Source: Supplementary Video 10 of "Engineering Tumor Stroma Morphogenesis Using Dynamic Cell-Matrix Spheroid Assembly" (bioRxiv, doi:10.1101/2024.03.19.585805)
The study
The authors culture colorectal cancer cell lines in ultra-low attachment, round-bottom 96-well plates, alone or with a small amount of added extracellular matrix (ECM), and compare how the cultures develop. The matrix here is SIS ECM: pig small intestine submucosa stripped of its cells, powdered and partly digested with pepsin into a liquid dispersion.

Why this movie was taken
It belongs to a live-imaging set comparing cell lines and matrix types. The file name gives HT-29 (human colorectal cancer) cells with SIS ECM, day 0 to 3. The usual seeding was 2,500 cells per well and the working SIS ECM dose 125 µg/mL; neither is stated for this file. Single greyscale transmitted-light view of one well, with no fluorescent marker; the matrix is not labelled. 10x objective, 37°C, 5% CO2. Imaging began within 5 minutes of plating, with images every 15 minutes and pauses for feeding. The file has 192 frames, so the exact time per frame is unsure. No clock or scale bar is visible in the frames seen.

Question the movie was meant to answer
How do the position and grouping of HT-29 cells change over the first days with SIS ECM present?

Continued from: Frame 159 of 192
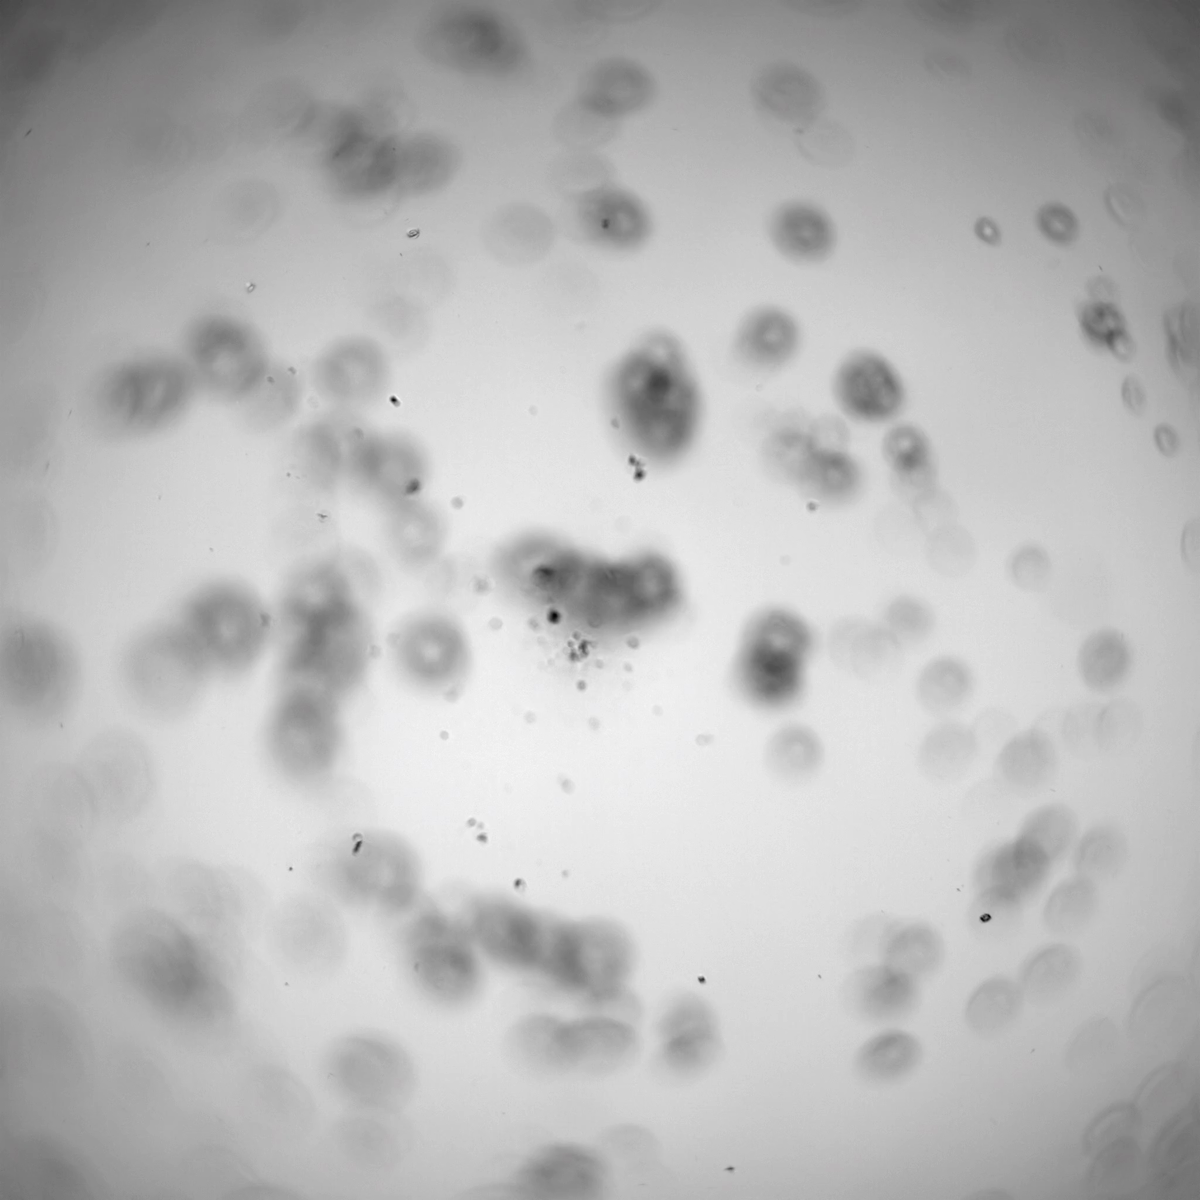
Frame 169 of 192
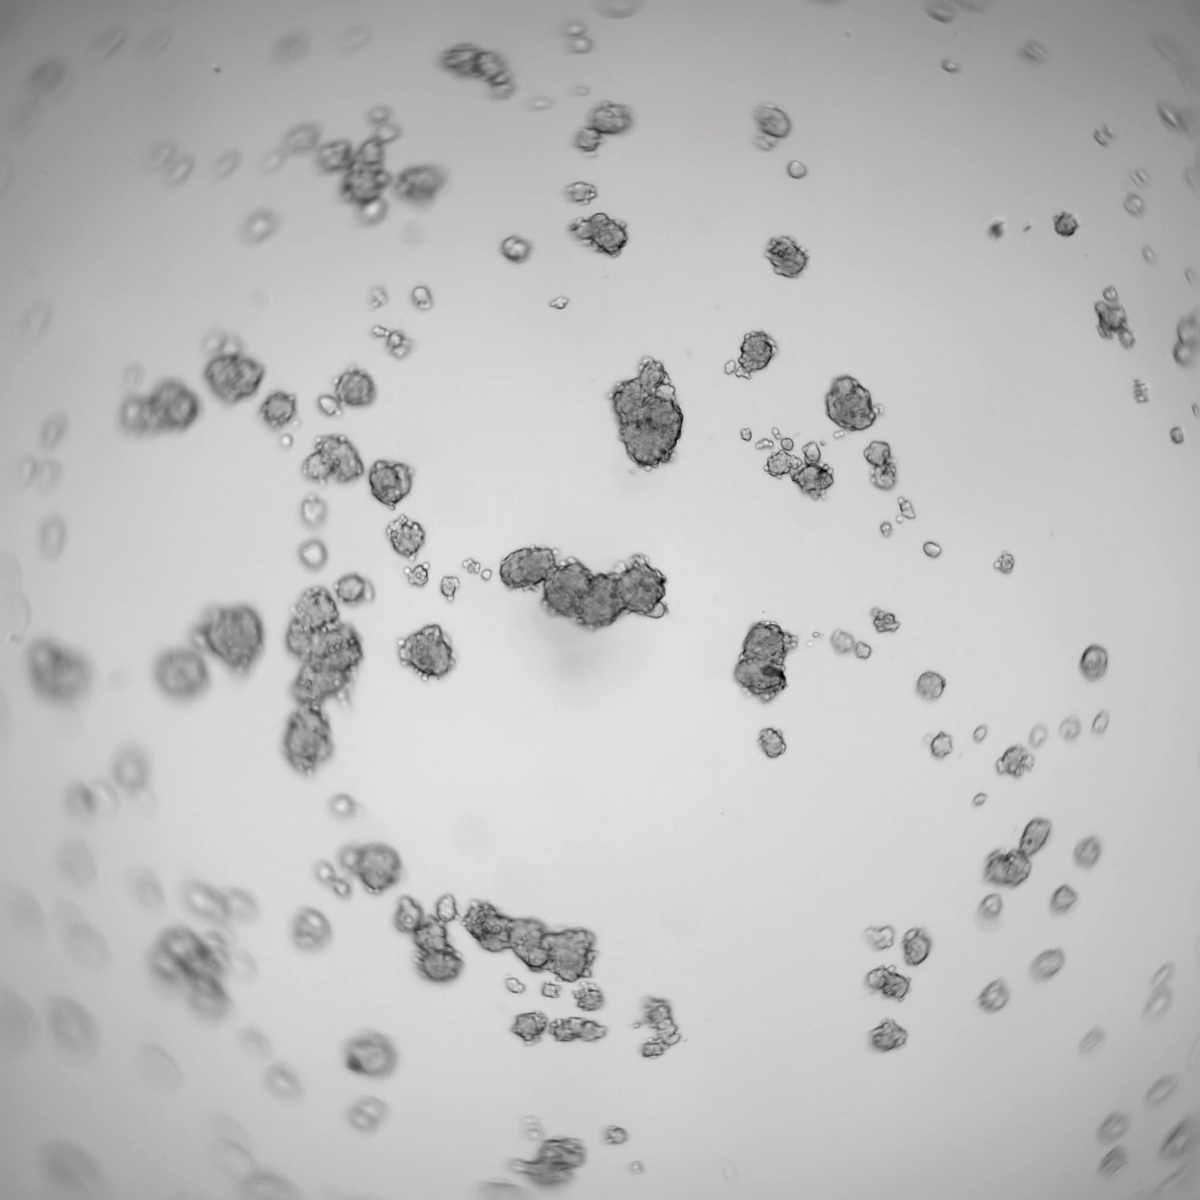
The HT-29 aggregates are still being drawn inward over roughly 2.5 hours, a little more slowly than before, while fusion between touching bodies lags. At matched focus, the upper-central aggregate moves down toward the central row and its upper-right neighbours travel faster inward. The small body below the right-hand pair closes on it, and the short line of small bodies beside that pair shortens. The central row barely moves, as expected near the middle of a shared contraction. The inner-left column also stays nearly in place and the upper-right rim moves little, so coupling through the unseen SIS ECM is probably uneven.

The central row's left body is still joined to its neighbour only through a narrow contact, and the row keeps distinct lobes, while the cleft of the right-hand pair becomes a broad waist. The upper-central aggregate has by now rounded into a nearly smooth oval, so actomyosin rounding can follow E-cadherin adhesion where bodies meet compactly. The left group of the lower chain still stands apart across a slender gap. Loose round cells persist, and no single spheroid forms.

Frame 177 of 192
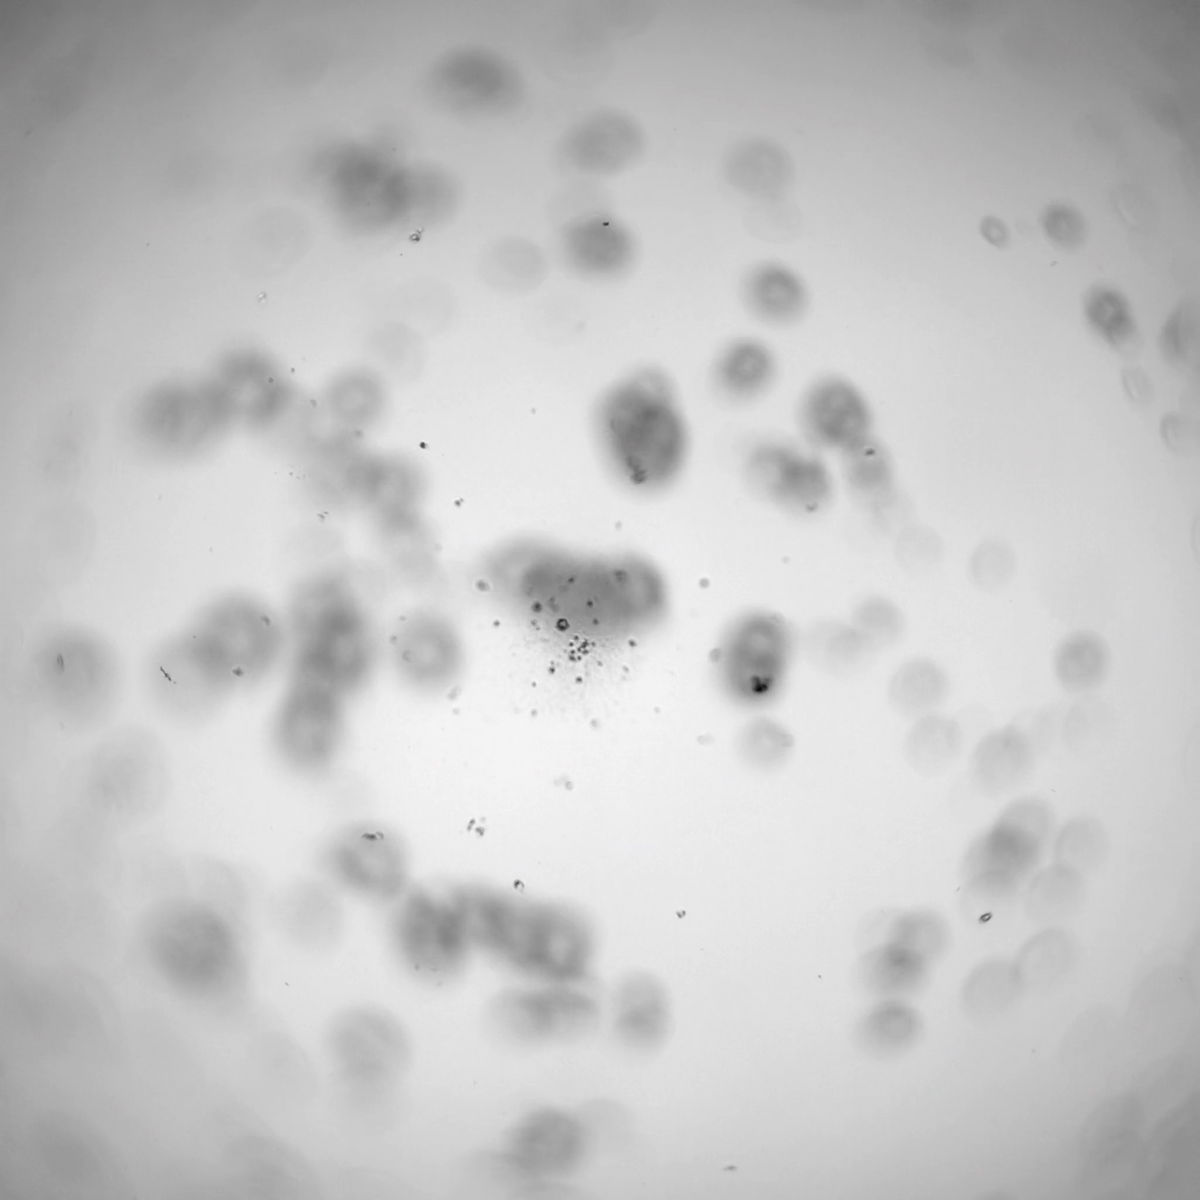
The HT-29 aggregates continue to be drawn inward over roughly two hours, now at about half their fastest pace, and the clearest shortening is in the column above and right of the middle. Its topmost body moves down farthest, the next nearly as far and the third less, while the central row hardly moves, so spacing within the column shrinks. This graded movement fits integrin-linked actomyosin shortening an unseen SIS ECM network. A gel sagging down the steeper outer wall could give a similar gradient, but the upper-right rim bodies remain almost still, so coupling or local resistance must differ there.

The right-hand pair also creeps inward with the small body below, still separated by a gap. A dark clump travels with the pair, unlike the fixed specks elsewhere, so it is probably attached dead cells or debris. It was in focus with the aggregate early in the interval but is sharp only in the deeper view at the end, so it may be slipping beneath the pair.

Fusion gains little: when last sharp, the central row kept its narrow contact and lobes, suggesting adhesion without whole-body rounding. The apparent merging now is defocus, and no single spheroid has formed.

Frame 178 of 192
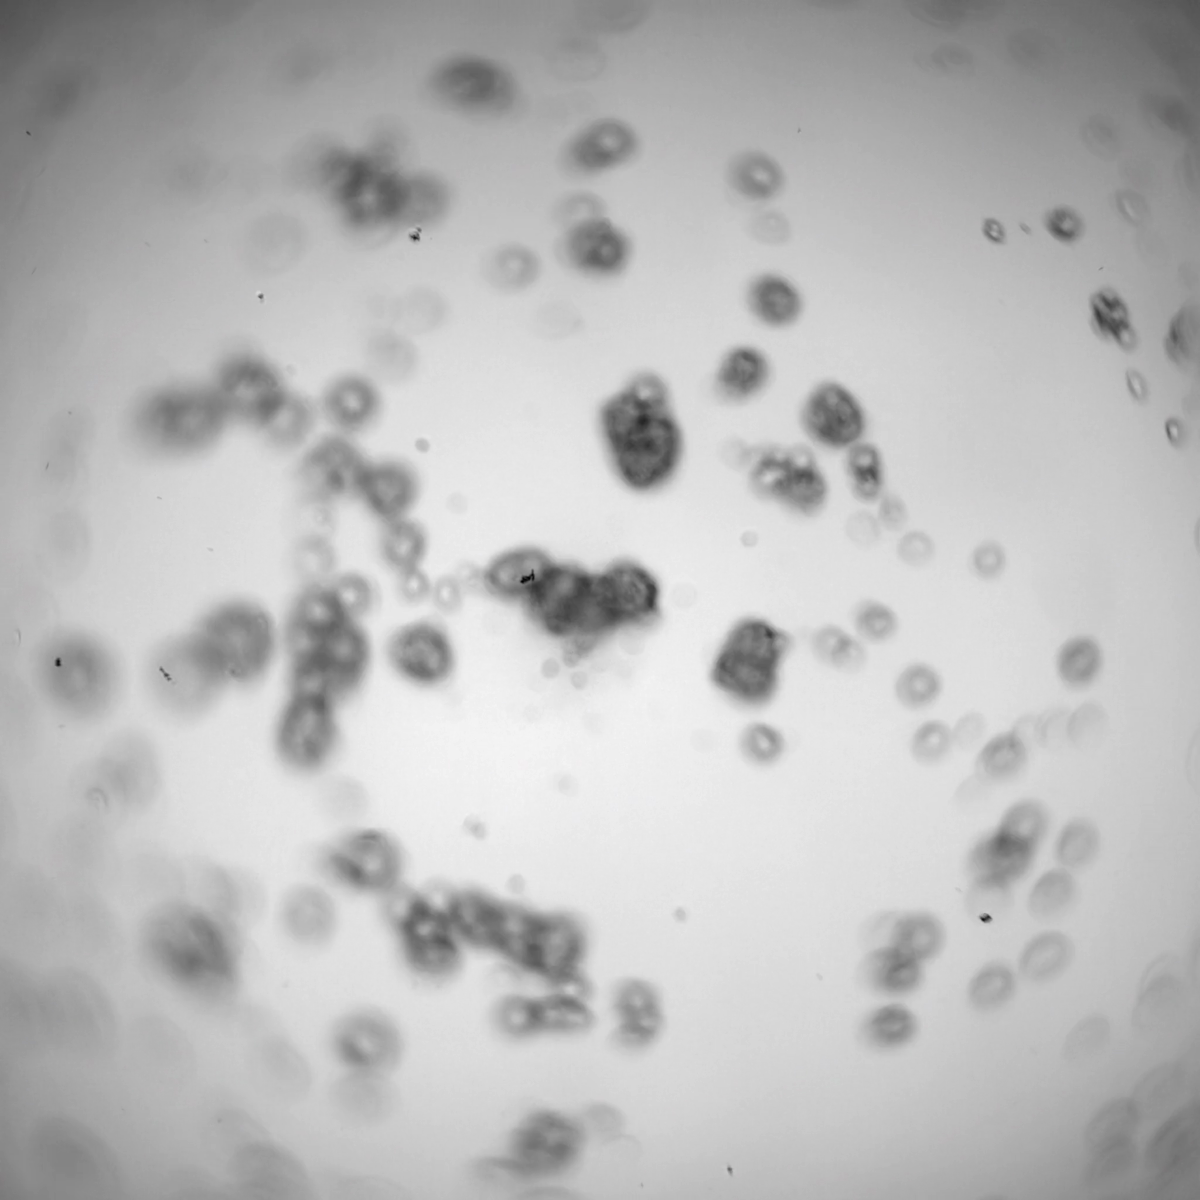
The HT-29 aggregates show no clear rearrangement over this single step (about 15 minutes). Refocusing accounts for most of the difference, and any inward creep is too small to separate from it.

This intermediate view agrees that fusion still trails gathering. The central row keeps its lobes, its left body joined only by a narrow contact, and the lower chain is still beaded. Between the left column and that row, small round bodies lie in a broken line, perhaps following a hidden SIS ECM strand. The right-hand pair gains an angular corner on its inward side just as the dark clump vanishes from its lower end. The corner may therefore be that clump, shifted and out of focus, although matrix pulling or incomplete actomyosin rounding could also shape it.

Central debris now blurs while the outermost specks sharpen, as expected if it coats a bowl-shaped floor. The central aggregates, closer to focus than the debris beneath them, then sit above that floor, which supports suspension in matrix.

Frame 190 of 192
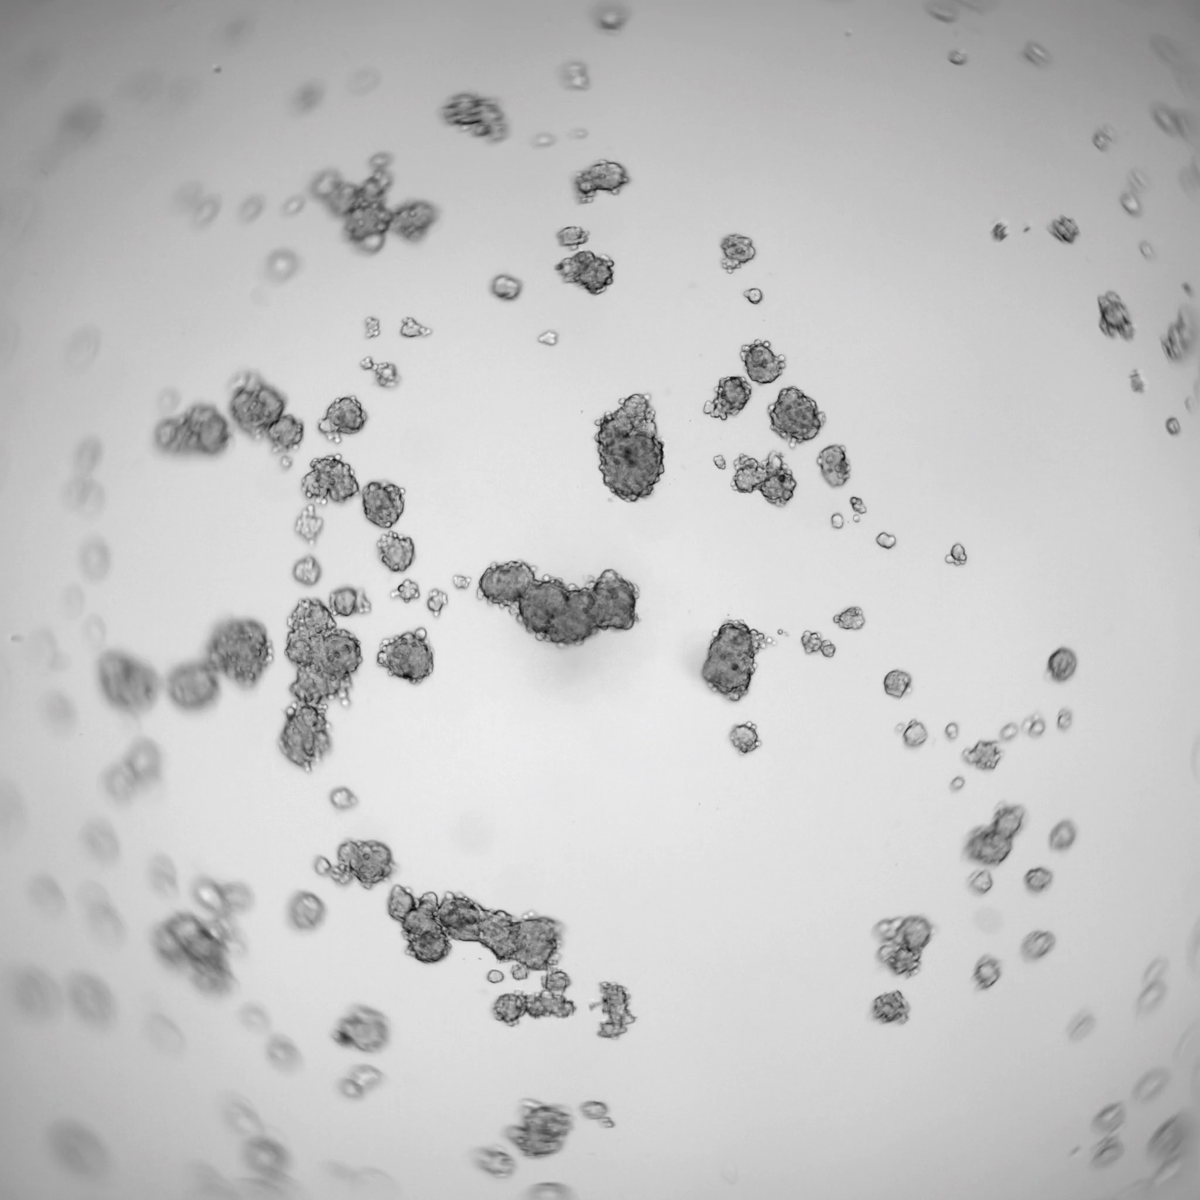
The HT-29 aggregates keep gathering inward over roughly three hours, at about the slower pace of the previous interval. In the column above and right of the middle, the topmost body again descends farthest, the next almost as far and the third less. The second and third are now close neighbours, while a dense aggregate beside them slides inward. This graded travel, seen at matched focus, still fits integrin-linked actomyosin shortening a hidden SIS ECM network. The far-left body also nears its neighbour, but the inner-left column and upper-right rim barely shift, so coupling remains uneven.

Gathering now yields another contact: the lower chain's left group closes its slender gap and meets the chain. Fusion is slow but moving. The central row keeps its lobes yet shortens, and the right-hand pair has lost its cleft and become one lumpy body. Round cells stud most surfaces, so E-cadherin cohesion has not yet smoothed them.

In the deep views a dark clump, probably the one the right-hand pair carried, lies below it and beyond its inward edge. It has moved toward the well's low point farther than the pair has. Loose matter sliding down a floor while aggregates stay above it would explain this, supporting suspension. No single spheroid has formed.

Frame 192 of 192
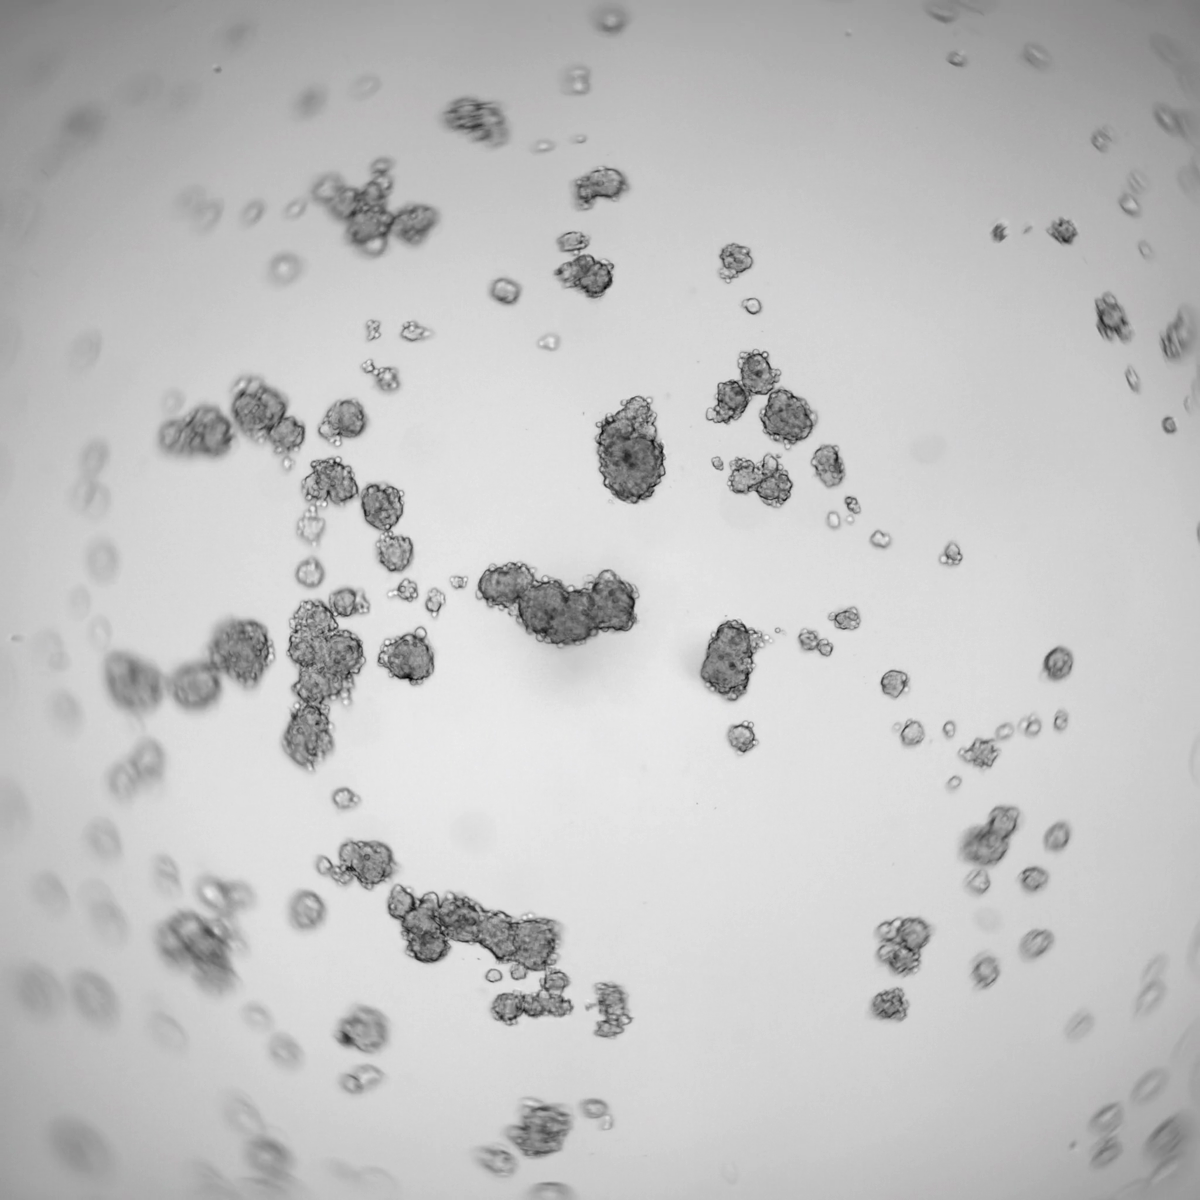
The HT-29 aggregates are still gathering as the recording ends, even over these last two steps (about 30 minutes). In the column above and right of the middle, the upper two bodies descend while the dense aggregate beside them slides inward, so the second body now touches, or nearly touches, its neighbours in a tight trio. Far-left bodies edge inward too, while the central row and outer fixed specks hold still, so the movement is real at matched focus. Integrin-linked actomyosin shortening of a shared SIS ECM remains the likeliest cause, but no strands were ever visible, and a weakening gel sagging toward the bowl's low point could contribute.

The dark clump beside the right-hand pair sharpens only at the deep focus that reveals the central debris, so it now lies below the pair instead of being carried at its level.

The culture therefore ends as many cohesive, lobed aggregates drawn closer together, with round cells on their surfaces and no single spheroid. The same cells without matrix form one compact central spheroid in this time, so the matrix redirected cohesion into local aggregates, and whole-field gathering remained slow and unfinished.

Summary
HT-29 cells kept off the plastic can hold only each other and the added SIS ECM. E-cadherin adhesion probably joins neighbours, actomyosin compacts them, and integrin pull on matrix may move whole groups; none of these was labelled. At the nominal 15 minutes per frame, the film spans about 48 hours, or longer if pauses matter. Cells first came to rest as scattered singles and small groups (frames 1–4, first 45 minutes), a time in which HT-29 cells without matrix had already pooled at the bottom. They gathered into local clusters by about 7 hours (frame 28), then compacted and fused with neighbours (frames 52–95, about 13–24 hours). Neighbourhoods partly separated, some moving in opposite directions (frames 77–112, about 19–28 hours). Much of the field then drew slowly inward (frames 112–192, about 28–48 hours), fastest at frames 134–158 at roughly a cell diameter per hour and about half that near the end. Some groups fused into smooth ovals; others stayed lobed. The culture ended as multiple aggregates, several in rows, with gathering still under way.

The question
HT-29 cells go from dispersed singles and small groups (about 450 separable objects in the measured area, frame 1) to many local clusters (about 210, frame 77), then fewer, larger aggregates with wide bare areas (about 50, frame 192). Position changes late: after about frame 112 most aggregates move inward, though the upper-right rim largely lags. No single spheroid forms. The companion films show what to compare. HT-29 cells alone form one central sheet by frame 4 and one compact spheroid later. With Matrigel most cells also pool centrally, while with collagen I they stay dispersed but show no inward drift. SIS ECM therefore appears to hold HT-29 cells apart at first, as collagen I does, and then to allow or drive a slow gathering that collagen I does not. These are single wells, and MC38 cells with SIS ECM pooled centrally within 45 minutes, so the restraint depends on cell line or handling. The matrix itself is invisible.

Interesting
1. Neighbourhoods moved apart before converging (frames 77–143). A matrix network under cell tension may have partly yielded, then contracted again. The movement is clear; the cause is uncertain, since flow or a weakening gel sagging under its load could contribute. Fluorescent SIS ECM with tracer beads, plus blebbistatin or β1-integrin blockade, would separate these.

2. Aggregates probably hang above the floor. Debris comes into focus at a deeper level than the central aggregates, first at the centre and then farther out as focus rises, as on a bowl-shaped floor (frames 144–178). A dark clump carried by the right-hand pair appears to drop below it and slide toward the low point (frames 172–191). Confidence is moderate. Z-stacks with labelled collagen and a marked well surface would test it.

3. Fusion speed varied with how bodies met. The upper-central trio, touching by frame 125, was a nearly smooth oval by about frame 158, and the right-hand pair lost its cleft between contact (about frame 148) and frame 190. The central row, joined by frame 134 with its left body attached by about frame 158, only shortened slowly and stayed lobed at frame 192. End-to-end rows may have small contacts, or trapped matrix may resist rounding; the round surface cells could be recruits, dividing or dying. The difference is clear; the explanation is open. E-cadherin and myosin imaging, matrix staining, and nuclear and caspase reporters would help.

